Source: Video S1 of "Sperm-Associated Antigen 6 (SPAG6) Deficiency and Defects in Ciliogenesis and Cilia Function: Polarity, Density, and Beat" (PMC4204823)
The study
The authors compare wild-type mice with mice lacking the Spag6 gene, and examine the cilia of the trachea and brain ependyma by video microscopy, electron microscopy and staining of tissue sections.

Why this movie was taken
It is the wild-type control (a littermate of Spag6 knockouts) for live observation of tracheal cilia. By the methods, trachea pieces from three-week-old mice were placed luminal side down on a coverslip in PBS at 37°C with some drops of blood, and viewed by differential interference contrast on an inverted microscope with a 100x oil objective and a colour camera at 30 frames per second. There is no fluorescent marker; contrast comes from the tissue itself. Single panel, labelled "Wild-type mouse"; the last frame is a text card, not tissue. No clock or scale bar is visible in the two frames seen, and the playback speed of this file is not stated.

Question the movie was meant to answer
How do cilia on the wild-type tracheal epithelium move, and how does the movement of neighbouring cilia compare?

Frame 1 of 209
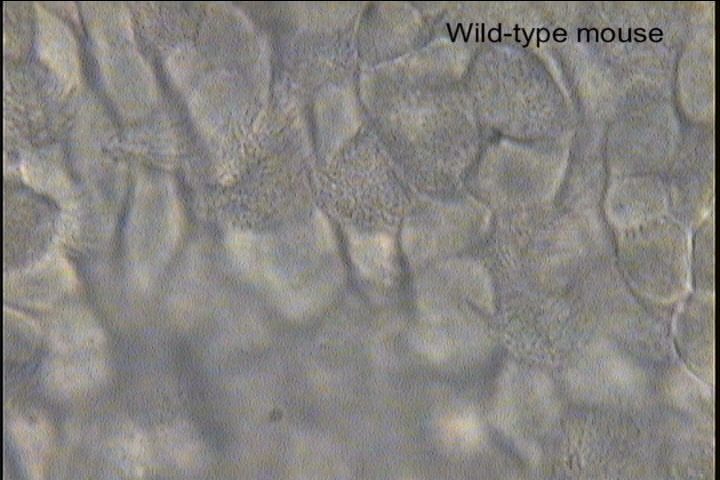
This is the airway lining of a normal mouse, a sheet in which multiciliated cells sit among non-ciliated, mostly secretory cells and together clear mucus from the trachea. Viewed onto its luminal face, the sheet shows both kinds: some cells carry a clearly hairy surface, while smooth, domed neighbours are probably secretory club cells bulging into the lumen. Several other cells are only finely stippled; stipple could be dense cilia seen nearly end-on, or the microvilli of a cell without motile cilia, and only movement can tell these apart. Where the tissue tilts, cilia appear side-on as tufts of fine, roughly parallel hairs.

From other work, each motile cilium is built on a 9+2 axoneme. Dynein motors slide the outer doublet microtubules using ATP, and the central apparatus, which includes SPAG6, helps regulate which dyneins are active through the radial spokes, shaping the bend. Clearance also needs basal bodies aligned within and between cells, so that effective strokes push the same way. This animal has Spag6, so the movie sets the normal reference for beating and for agreement between neighbours.

At this moment the epithelium looks intact, with clear cell borders and cilia in place. The tufts lean differently in different places, but a single frame cannot separate stroke phase from tissue tilt, nor show whether they beat.

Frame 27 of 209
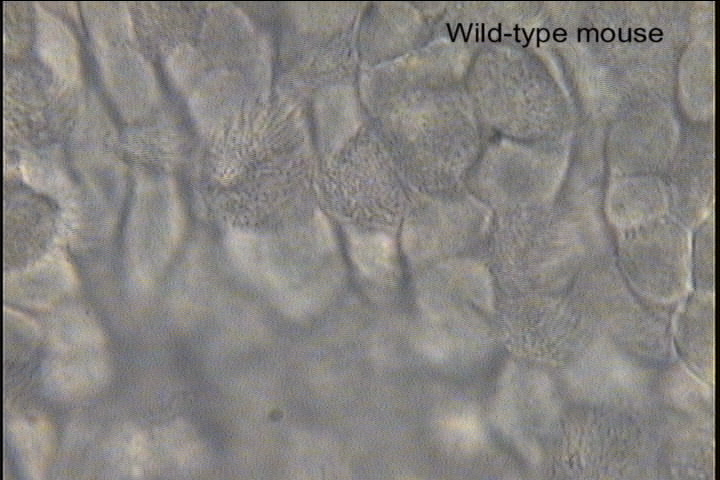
The multiciliated cells are beating: their cilia change posture while the cell bodies beneath them hold still. On the large ciliated cell near the centre, the cilia go from a tangled-looking mat to a clear fan. The side-on tuft above a narrow smooth cell loses its long pointed wisp and becomes shorter and smeared. Borders and smooth domed neighbours barely move, so tissue drift cannot explain this. Part of the lean noted earlier is therefore stroke phase, not just tilt.

The shapes shift back and forth rather than progressing, as expected if dyneins bend and re-bend each axoneme in cycles. If playback is real time, the fan-bearing cell beats only about 3.4 times a second and the tuft about 5.3, so this interval holds roughly three beats of the fan and four or five of the tuft. Both are slow beside wild-type mouse trachea in other studies (about 10 Hz [PMC8008965]; about 14 Hz at room temperature and 19 Hz at 37°C [PMC9178357]), perhaps because the tissue was excised, cooled or pressed against glass.

Within the fan, adjacent cilia bend alike, suggesting local coordination; the differing rates already argue against one shared rhythm between cells.

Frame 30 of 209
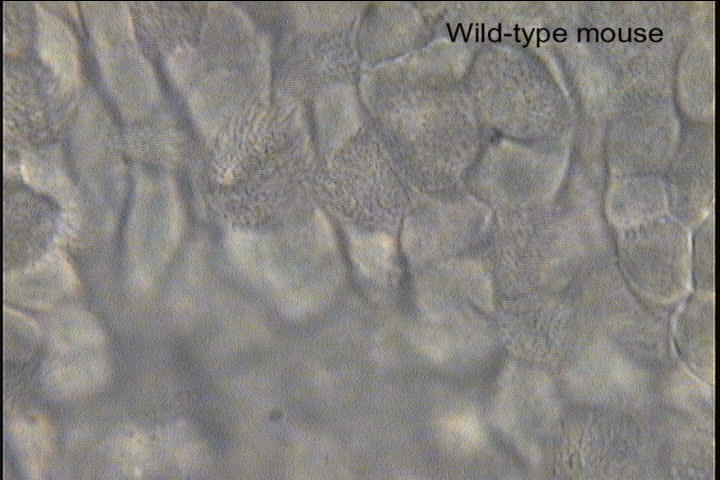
The ciliated cell with the fan carries its cilia through a change of bend, and it does so as a group. The cilia begin splayed and gently curved, straighten into a tighter, more upright sheaf, then curl over with wavy, overlapping shafts. The base of the fan and the surrounding cell borders stay put, so the bending lies in the ciliary shafts. This fits dynein activity switching between sides of each axoneme, with the central apparatus probably helping to time the switch, though neither is visible here.

Cilia within the fan curve alike with a small gradation across it, which supports coordination over short distances within one cell. The side-on tuft beyond it stays smeared and changes outline. Among the stippled neighbours, the one directly beside the fan rearranges its stipple, while the two larger ones farther along keep theirs.

If playback is real time, this spans about 0.1 s, roughly a third of one beat at this cell's rate of about 3.4 per second. The smooth sequence is therefore probably one continuous part of a single stroke, although which half of the stroke it belongs to is not clear.

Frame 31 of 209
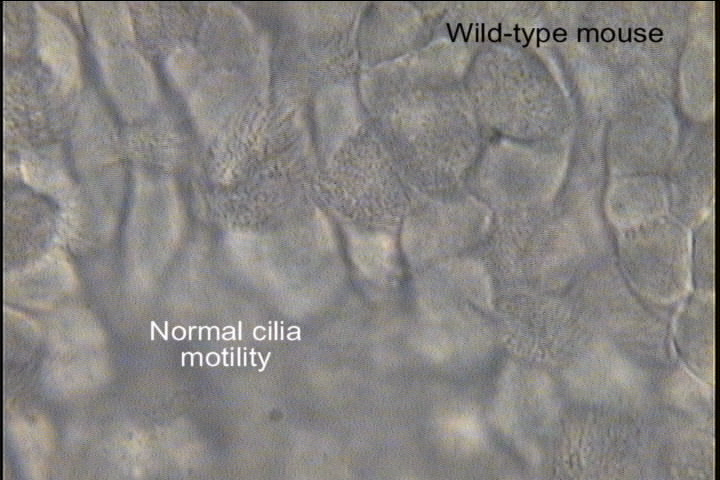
The fan-bearing cell keeps beating. In one frame its cilia go from closely packed, wavy shafts to a looser, more drawn-out sheaf, while the stippled part of its ciliary surface nearer the smooth cell below rearranges only slightly. The smooth neighbours and cell borders hold position, so the axonemes are re-bending on a stationary apical surface. The side-on tuft above the narrow smooth cell remains smeared, so its posture cannot be matched to the fan's.

If playback is real time, about 33 ms separates the two frames. At this cell's rate of about 3.4 beats per second that is only about a ninth of a beat, so the change is a small part of one stroke rather than a switch from one stroke to the next.

The caption "Normal cilia motility" that appears here is the authors' verdict. These two frames support active bending, but do not by themselves establish normal frequency or coordination between cells.

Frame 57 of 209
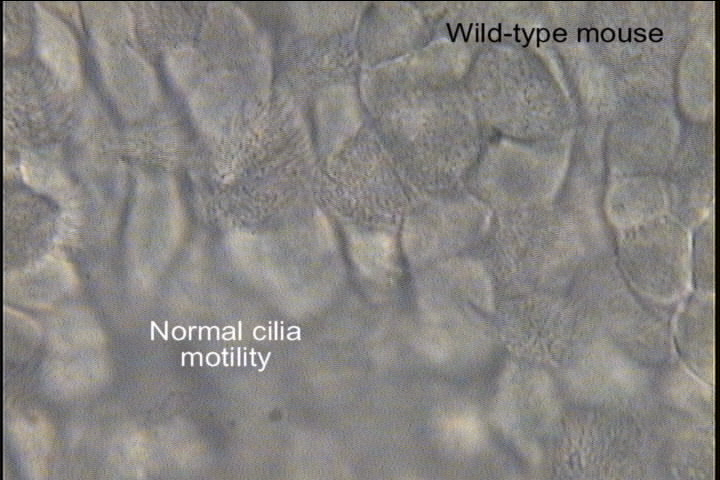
The multiciliated cells keep beating without visible loss of activity. The fan-bearing cell's cilia pass repeatedly between wavy, overlapping shafts and a looser, splayed sheaf, always from the same base and leaning toward the same side, while cell borders stay nearly fixed. That recurrence is what repeated dynein-driven bending should give. The constant lean probably reflects basal bodies holding the beat axis steady, although tissue tilt could also contribute.

At real-time playback this interval is about 0.9 s, or about three beats of the fan, four or five of the tuft and nearly nine of the quickest ciliated cell in the patch beyond the smooth cells, which beats about ten times a second. ATP supply and axonemal control seem adequate over that time, but the cells plainly do not share one rate.

Motion is shared by several cells, including the stippled cell beside the fan, but not by all stippled ones: two larger stippled cells farther from the tissue edge stay as still as the smooth domes, so their stipple is probably microvilli or cilia that are not beating. The fine horizontal streaks in the tuft arise because the two halves of each video frame were recorded about 1/60 s apart, so they still report real movement of its cilia in that time.

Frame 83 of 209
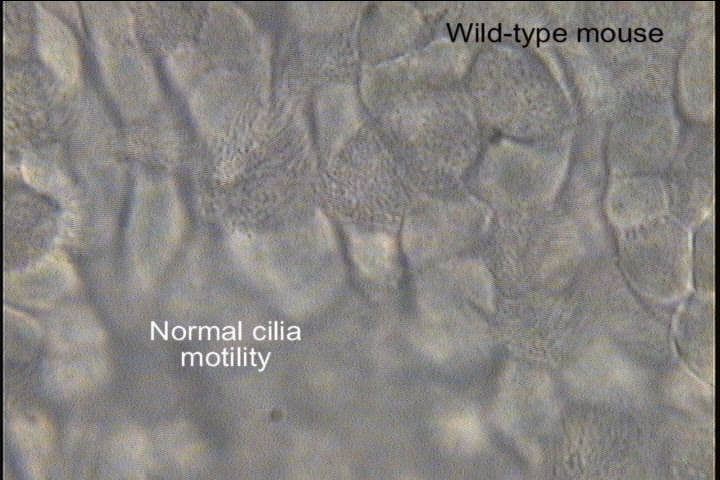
The multiciliated cells simply keep beating, with no sign of slowing or stalling. The cilia of the fan-bearing cell again alternate between a wavy, slanted sheaf and a more upright, splayed one, and return to the slanted form from the same anchored base. Shafts next to each other still curve alike, probably because the cell's basal bodies share an orientation and the cilia are coupled through the fluid. The agreement is local, though: the stippled part of the same cell runs slightly faster, near 4 beats per second against about 3.4 in the fan itself.

The ciliated patch on the far side of the smooth cells, lower in the sheet, also changes from stipple to streaky, slanted shafts, adding another active area. If playback is real time, its lower cell beats roughly 7 to 9 times a second and the cell just above it about 10, two to three times as often as the fan. Cells at such different rates cannot keep a fixed phase, so no steady synchrony or metachronal wave can link the fan to this patch.

The smooth, probably secretory cells hold their places; the rounded contour now clearer behind the fan is more likely a small focus change than swelling.

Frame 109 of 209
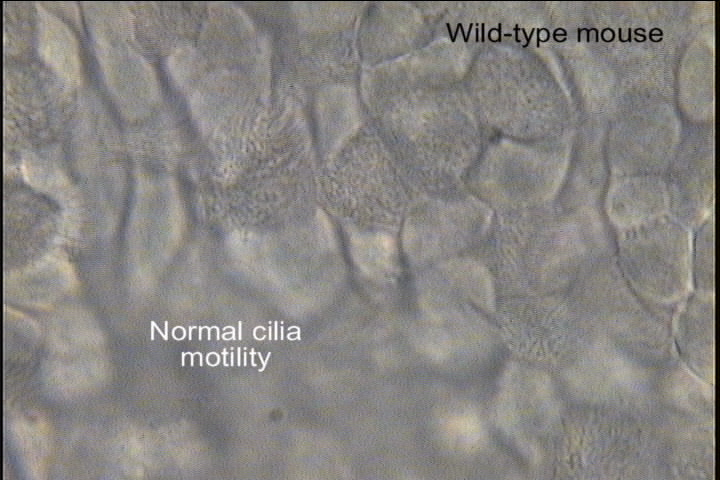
The multiciliated cells go on beating without losing activity, so this stretch mainly adds endurance to the wild-type reference. The fan-bearing cell's cilia pass through slanted, splayed and wavy, overlapping arrangements without settling into any of them, as expected if dyneins keep re-bending axonemes around fixed basal bodies.

The stippled cell beside the fan shows its cilia sometimes as crisp dots and sometimes as blurred or streaky marks. Its shafts are probably seen end-on when upright and obliquely when bent, and it is beating, though without one clear rhythm (mostly 3 to 6 per second if playback is real time). Its two larger stippled neighbours keep the same dots in the same places, which shows that the shimmer is not a focus effect across the sheet. The rounded cell at the tissue edge carries a profile fringe that changes outline only modestly but rhythmically, about 7.5 times a second.

Smooth neighbours keep their places and shapes apart from slight shifts in edge sharpness. Activity is therefore shared by several cells, each near its own rate, so they pass in and out of step rather than beating in phase.

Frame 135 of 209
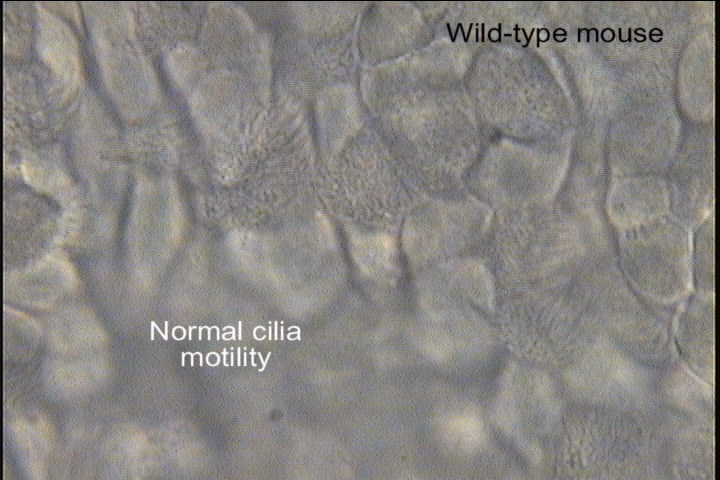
The multiciliated cells are still beating, and the patch beyond the smooth cells, lower in the sheet, now gives a better view of its stroke. Its surface alternates between stipple and slanted shafts, ending with a spray of fine shafts where mostly dots showed before. Cilia seen end-on when upright and obliquely when bent would produce this, and the recurrence argues against a single focus shift.

When extended, these shafts lean broadly the same way as those of the fan-bearing cell, which again passes from wavy and overlapping to splayed. That hints at a shared beat axis, as planar polarity signalling aligns basal bodies between cells in other airway studies. It concerns orientation, not phase, and tissue tilt could mimic it. The side-on tuft, for instance, points elsewhere, perhaps because its cell lies on a fold.

The smooth cells stay still, and beating shows no decline over roughly another 0.9 s if playback is real time.

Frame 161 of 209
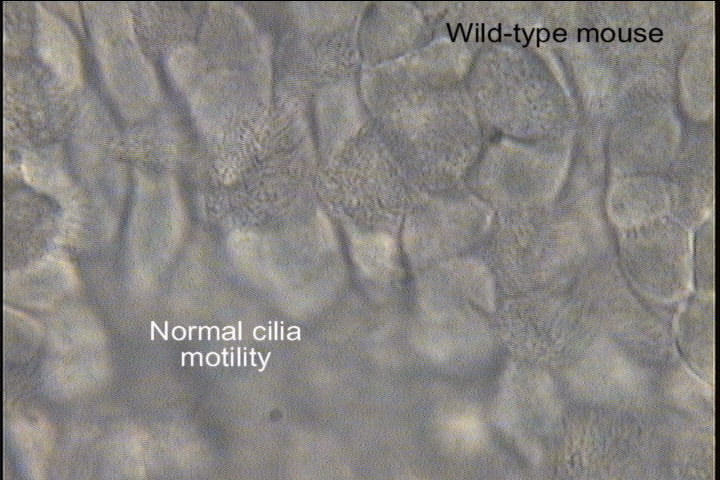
The multiciliated cells go on beating, and the side-on tuft above the narrow smooth cell now shows recurrence of its own. Its long pointed wisp shortens to a blunt, frayed brush, fades into a smear, then draws out again from the same base. That return fits cyclic, dynein-driven bending better than cilia being displaced or lost. At about 5.3 beats per second, if playback is real time, the tuft completes four or five such cycles here.

The fan-bearing cell is in different postures when the tuft is drawn out: its shafts are extended and splayed in one view, but shorter, wavier and more overlapping in the other. That is expected, because the fan beats about 3.4 times a second, so the two cells drift through every phase relation within about half a second. They are not phase-locked, and no stable metachronal wave can join them. The tuft and the fringe of the rounded edge cell beside it do share rhythms, near 5.3 and 7.5 per second, but where cilia overlap in the view this may be one cell's cilia sweeping across the other rather than coupling.

The lower patch beyond the smooth cells again alternates between stipple and slanted shafts, while the smooth cells hold still.

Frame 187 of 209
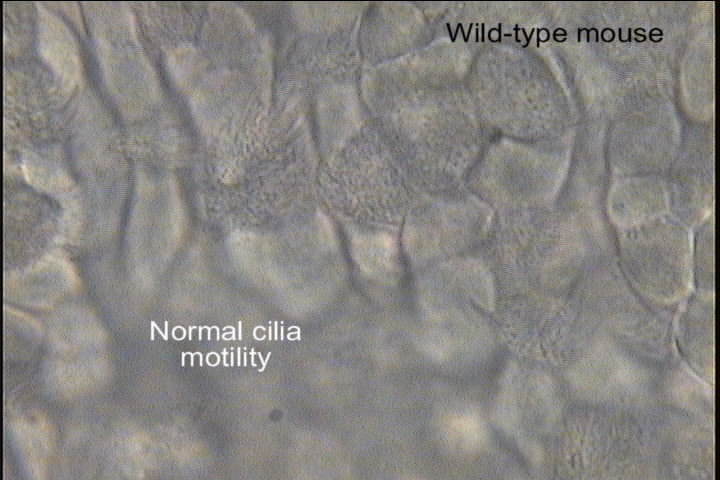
The multiciliated cells beat on undiminished, roughly six seconds into the record if playback is real time. By now the fan-bearing cell has made about 20 beats, the tuft above 30, and the fastest cell of the lower patch more than 60. Each cell stays near its own rate, without the slowing expected if ATP were running out.

The fan-bearing cell's cilia go from wavy, overlapping shafts through a shorter, more upright arrangement to a splayed fan of longer shafts, on an unmoved base. This looks like one slow opening, but the interval holds about three beats of this cell, so the postures belong to different strokes.

The side-on tuft meanwhile passes between drawn-out, smeared and blunter outlines. It differs between two views in which the fan is similarly splayed, as it should if the two cells run at different rates.

The smooth neighbours stay put. No blood cell or mucus is clearly carried across the surface, so the movie supports sustained ciliary bending here but does not show how well it drives clearance.

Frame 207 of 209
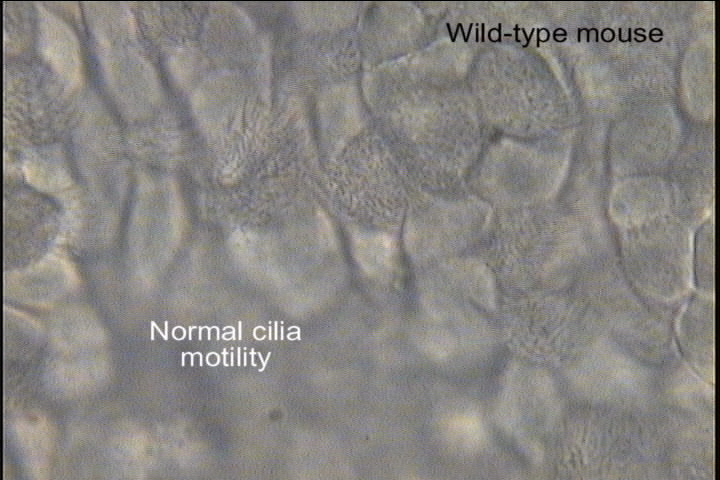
The multiciliated cells are still beating near the end of the tissue record. The fan-bearing cell passes from wavy, overlapping shafts through denser sheaves to a crisp fan of separate, gently curved cilia, on the same base. Such sharpness suggests those cilia moved little during that exposure, perhaps near the turn between strokes, when dynein activity would be switching sides.

The lower patch beyond the smooth cells also shows distinct slanted shafts at the end, whereas the side-on tuft, more drawn out shortly before, is blurred again. With each cell near its own rate, such matches and mismatches come and go and carry no fixed phase.

Overall, the wild-type cilia bend repeatedly, at about 3 to 11 beats per second depending on the cell if playback is real time, with local agreement inside the fan-bearing cell and a similar lean in at least one other patch. In most beating cells the movement that can be followed is also biased toward the same side, that of the tuft and the tissue edge, while still cells show no bias. This hints at a shared polarity of beating, but effective-stroke direction is not established, and SPAG6's contribution can only be judged against the knockout.

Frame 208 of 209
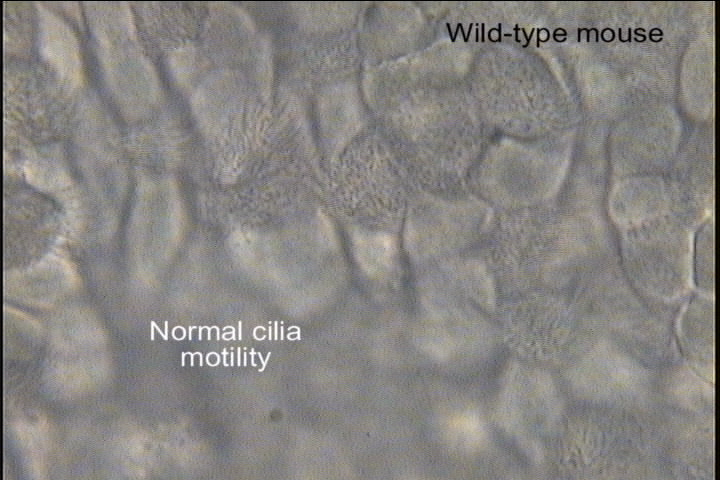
The fan-bearing cell shifts its cilia only a little in this single frame: the separate, curved shafts stay drawn out on the same base while their curve and spacing change slightly. The crisp fan is therefore not lost at once. At real-time playback the step is about 33 ms, about a ninth of this cell's beat, so a small advance is all one stroke should give. Slow movement here would fit my guess of a turn between strokes, but does not prove it.

The lowest beating patch, beyond the smooth cells, loses its distinct slanted shafts over the same step and looks shorter and more stippled. It beats two to three times as fast as the fan, so 33 ms covers about a quarter to a third of its beat and a larger change is expected. That the two cells change together here is no sign of shared phase. The side-on tuft stays blurred and adds nothing.

The smooth cells hold their places, so beating, not drift, explains the change.

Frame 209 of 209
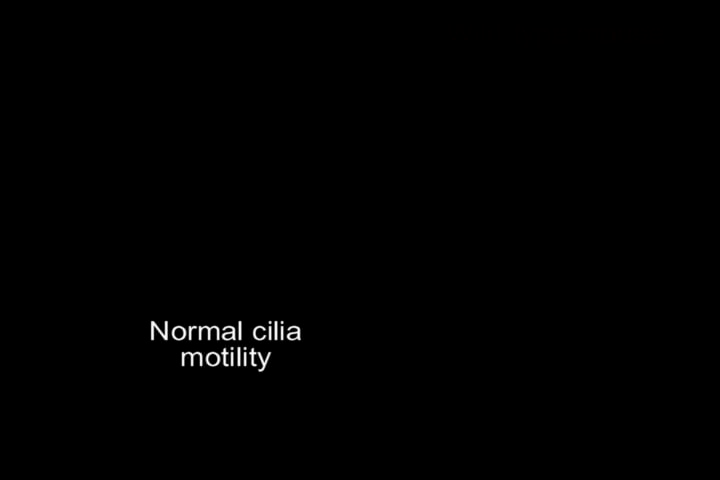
The epithelium is no longer in view: the tissue record has ended and only the authors' caption remains, so this step says nothing about the cilia. The loss of the image is an edit, not an arrest of beating, because the multiciliated cells were still moving their cilia at the last tissue frame.

What the movie supports is sustained, cyclic bending in many wild-type cells, with cilia inside the fan-bearing cell curving together locally on a fixed base. That is what working dyneins and an intact central apparatus should give, though neither is visible here. The similar lean of the lower patch, and the shared side toward which movement is biased in most beating cells, hint at a common beat axis. Neighbouring cells do not all beat in phase: if playback is real time their rates run from about 3.4 to 11 per second, too different to hold a fixed relation. The caption's "normal" is the authors' judgement; effective-stroke direction and fluid transport were not established from these views, and SPAG6's role needs the knockout.

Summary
The tracheal lining here combines multiciliated cells with smooth, probably secretory neighbours. In motile cilia generally, dyneins slide axonemal doublets while the central apparatus and radial spokes help time which dyneins act. Basal bodies set beat direction, and cell-to-cell alignment lets strokes move mucus.

Times and rates assume real-time playback at 30 frames per second, which is not stated but fits the evenly spaced half-frames kept in the recording from about frame 14 onward. These give 60 views per second, enough to read beat rates. The fan-bearing cell beats about 3.4 times a second (its stippled part near 4), the side-on tuft about 5.3, the rounded edge cell about 7.5, the lower patch 7 to 9 with the cell just above it about 10, and other cells 7 to 11. Cilia bend and return from fixed bases while borders creep by only a trace. Activity shows no decline through frame 208 (about 6.9 s); frame 209 is only a caption. Not every textured cell beats: two large stippled cells stay as still as the smooth domes. This is sustained, cyclic motion, as working axonemes should give, but the motors, their control and fluid transport were not visible.

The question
How do the cilia move? They bend rhythmically at about 3 to 11 beats per second, each cell near its own rate. The slower cells fall below wild-type mouse trachea in other studies (about 10 Hz [PMC8008965]; about 19 Hz at 37°C [PMC9178357]), probably from handling or cooling. In the authors' knockout movie, read the same way, the cilia that move do so mainly at 1 Hz or slower, with no rhythm like these.

How do neighbours compare? Within the fan-bearing cell, adjacent shafts curve together (frames 27–31), but agreement is local and its parts differ slightly in rate. Between cells, rates differ up to threefold, so the fan, tuft and lower patch cannot be phase-locked, and no steady metachronal wave links them. Direction agrees better than timing: the lower patch leans broadly like the fan (frame 135), and in most beating cells the movement that can be followed is biased toward the same side, whereas still cells show no bias. One half of the fan lacks this bias, and effective-stroke direction remains unresolved.

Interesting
1. Wild-type cells share a broad direction of movement yet beat at different rates. Rate may be set cell by cell (ATP, calcium, damage) while polarity is set by the tissue, and coupling through thin saline without mucus may be too weak to lock them. I am fairly confident of the spread in rates, less so of its cause. Recording at several hundred frames per second with controlled temperature, before and after adding mucus or a viscous medium, would test it.

2. The side-on tuft points differently from the fan and lower patch. This could reflect a tissue fold or locally different basal-body polarity. A fold seems likelier, but confidence is low to moderate. Focal stacks would reveal a fold; basal-foot staining with planar polarity markers (such as Vangl1, which forms a crescent on one side of wild-type tracheal ciliated cells [PMC8008965]) on the same cells would reveal polarity.

3. Two large stippled cells, a striped cell at the lower margin of the view and a row of short dots along a border between two mostly smooth cells all persist without beating through frame 208. They could be microvilli on secretory or immature cells, a junctional feature, or cilia that have stopped. I am confident that they do not beat visibly, but unsure what they are. Staining for acetylated tubulin, basal bodies, actin and ZO-1, plus scanning electron microscopy, would distinguish these.

